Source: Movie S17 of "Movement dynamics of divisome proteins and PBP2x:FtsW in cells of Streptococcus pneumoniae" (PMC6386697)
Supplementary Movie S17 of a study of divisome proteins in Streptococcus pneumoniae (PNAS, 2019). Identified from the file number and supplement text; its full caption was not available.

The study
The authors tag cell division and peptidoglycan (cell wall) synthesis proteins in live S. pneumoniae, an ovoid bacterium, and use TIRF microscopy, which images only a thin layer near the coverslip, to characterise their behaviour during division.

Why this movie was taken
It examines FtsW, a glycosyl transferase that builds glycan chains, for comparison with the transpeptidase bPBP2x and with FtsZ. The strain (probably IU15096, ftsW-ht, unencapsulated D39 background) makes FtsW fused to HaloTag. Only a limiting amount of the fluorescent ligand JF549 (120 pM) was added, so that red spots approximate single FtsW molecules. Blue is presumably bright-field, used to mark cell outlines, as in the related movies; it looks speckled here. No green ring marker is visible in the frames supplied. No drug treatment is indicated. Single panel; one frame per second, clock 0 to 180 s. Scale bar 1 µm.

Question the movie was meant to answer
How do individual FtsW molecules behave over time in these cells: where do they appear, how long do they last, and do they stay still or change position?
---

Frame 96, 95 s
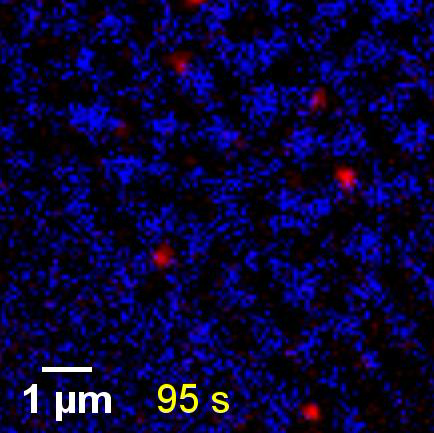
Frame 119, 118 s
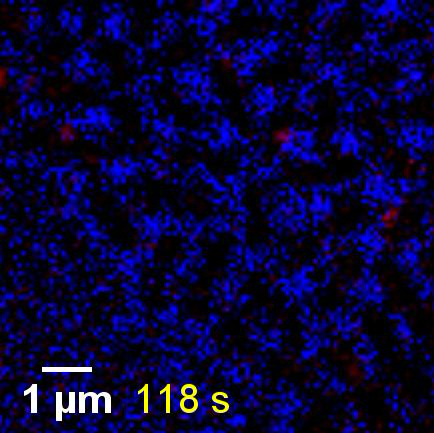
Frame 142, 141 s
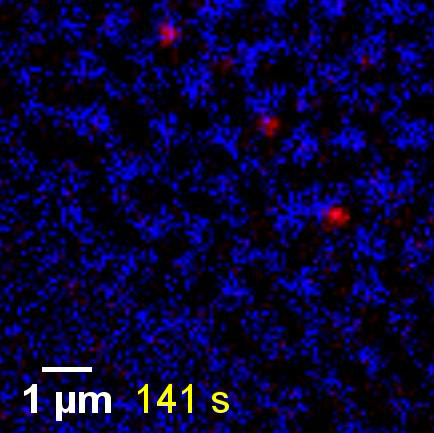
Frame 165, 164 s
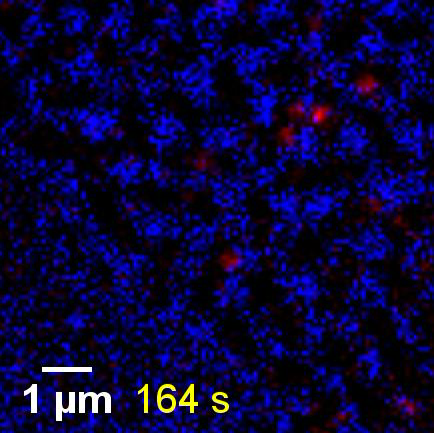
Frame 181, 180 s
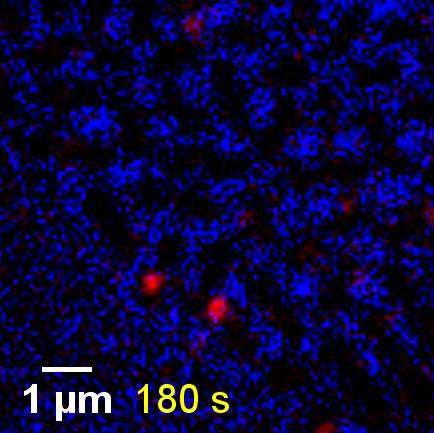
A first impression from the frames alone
One FtsW travels out, pauses, reverses and retraces its line. Seen: a signal lit at every second (notes 14-16) moves about 0.35 µm at about 15 nm/s from 116 to 141 s. It stalls for about 8 s, then returns along the same line within about 0.05 µm at about 24 nm/s, and stalls again at its starting end from 165 to 171 s. Known: pneumococcal FtsW moves with wall synthesis, and B. subtilis PBP2B reverses in a fraction of runs (PMC10994842). Inference: one synthase may switch direction, perhaps because it shares a complex with an opposing enzyme or is handed to an oppositely moving one. The faster return is odd if the same complex simply turns round. An unseen exchange of two dyes, or a molecule climbing the curved membrane and coming back, remains possible.

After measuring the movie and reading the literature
One FtsW molecule turns back along its line
In one of eight long FtsW runs in this movie, a labelled cell-wall-building enzyme travels about 0.4 µm, pauses for several seconds and travels back; the paper prints this very trace in a supplementary figure without comment, and the same protein is reported to reverse in Staphylococcus aureus.

What is missing comes first: no second FtsW movie was supplied and no test here reaches the cause, so this is one event in one cell.

FtsW polymerises glycan strands at the pneumococcal septum. A labelled molecule usually slides one way until it bleaches, leaves, or passes out of the thin TIRF layer. The first reader picked a molecule that goes out, waits and comes back. The pixels confirm it, for 1 of 8 mobile FtsW tracks.

The spot moves left at 15.8 nm/s from 116 to 141 s, stands nearly still to about 149 s, and moves right at 25.8 nm/s until 165 s, over about 0.39 µm each way; a pause-and-turn model far outperforms a straight line. The two paths overlie for their inner part but separate by 70-100 nm at the far right, so 'retraces its line' is only partly true.

Is it one molecule? At the turn there is no dark frame, no doubling and no broadening, and a dark frame would have been obvious. That favours one molecule, but the different speeds and the split right ends are what two molecules might give, and after 160 s passing molecules blur identity. The other rival is steady circling of a small septum seen from the side: its best fit gives 22 nm/s, near the published FtsW mean of 19.3. It fits worse and predicts equally bright ends, whereas the left is bright and the right dim. I put a true reversal at about 80%.

It is not frequent here. None of 7 mobile bPBP2x tracks in three movies reverses, nor do the other 7 FtsW tracks; methicillin-treated cells give no mobile track. The return is also faster than any other FtsW run in the movie. These numbers are too small for a rate.

It is not new. The third FtsW-HT kymograph of SI Fig. S20B is this ring, with the same early track, V-shaped track and passing spots. Fig. 7B prints a similar turn for the partner bPBP2x. I found no sentence in the paper that mentions either. Later, single FtsW molecules in S. aureus were reported to switch between clockwise and counter-clockwise, read as a new strand started the other way, and 29% of B. subtilis PBP2B runs end in a change of direction, read as opposed synthases in one complex. The first reader's mechanism is thus a published idea that this movie neither supports nor refutes.

What remains is a measured pneumococcal example, already on the page, of a behaviour known for the same protein elsewhere.

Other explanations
(a) Hand-over between two dyes, about 7%: one must vanish and another start within about 1 s and 50 nm at equal brightness; no gap, doubling or broadening at the turn. The different speeds of the two legs and their separated right ends are what two molecules would give, so it is not excluded. (b) Constant circling of a small septum seen edge-on, about 10%: the sinusoid gives 425 nm diameter and 22 nm/s, close to the paper's FtsW mean of 19.3 ± 7.9 nm/s (Fig. 7F), which counts in its favour. Against: worse fit (BIC 385 against 353), unequal ends (left about 25k, right 10-18k), equal mid-path signal on both legs (20-24k out, 23-24k back), and an earlier molecule on this ring that faded at the right end and did not come back (bleaching could also do that). The cell outline could not be resolved, so septum width was not measured. (c) Climbing the membrane and returning: still a reversal, and the turn is bright; disfavoured. (d) Drift: at most 18 nm, excluded. (e) A change of lane or neighbouring ring during the return: compatible with the 70-100 nm separation; not excluded.

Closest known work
Nearest, PMC10994846 (opened): single FtsW-HT, PBP1 and DivIB molecules in S. aureus pass between clockwise and counter-clockwise motion, with kymographs; the authors suggest a complex starting a new strand the other way. Same protein, tag and behaviour; different species. PMC6386697 (source, passages and figures opened): the same event plotted, uncommented. PMC10994842 (opened): B. subtilis PBP2B, 29 ± 3% of processive runs end in a change of direction; opposed synthases in one complex proposed. PMC11208587 (opened): elongasome reversals and pauses, tug-of-war; different machine. PMC12214887 (opened): pneumococcal FtsW and PBP2x move both ways at about 20 nm/s; returned passages do not describe one molecule reversing. Left as new: only the measurements (pause length, two speeds, path overlap) of one already printed pneumococcal trace.

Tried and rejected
My earlier count of 'about six' bPBP2x runs is corrected to 7, and my statement that both speeds lie in the range of other runs is withdrawn for the return leg. A tight linker (6-pixel step) and a looser one (8-pixel) both recover the track. Averaged bright-field did not resolve the cell edge. One other FtsW track has a 98 nm backward tail in the automatic fit (23-83 s), below the 150 nm cut, and its kymograph is a plain single run; not counted. A tilted full-size ring was rejected by geometry alone (inference). The Fig. 7B bPBP2x turn was seen only in print; its movie was not identified or measured.

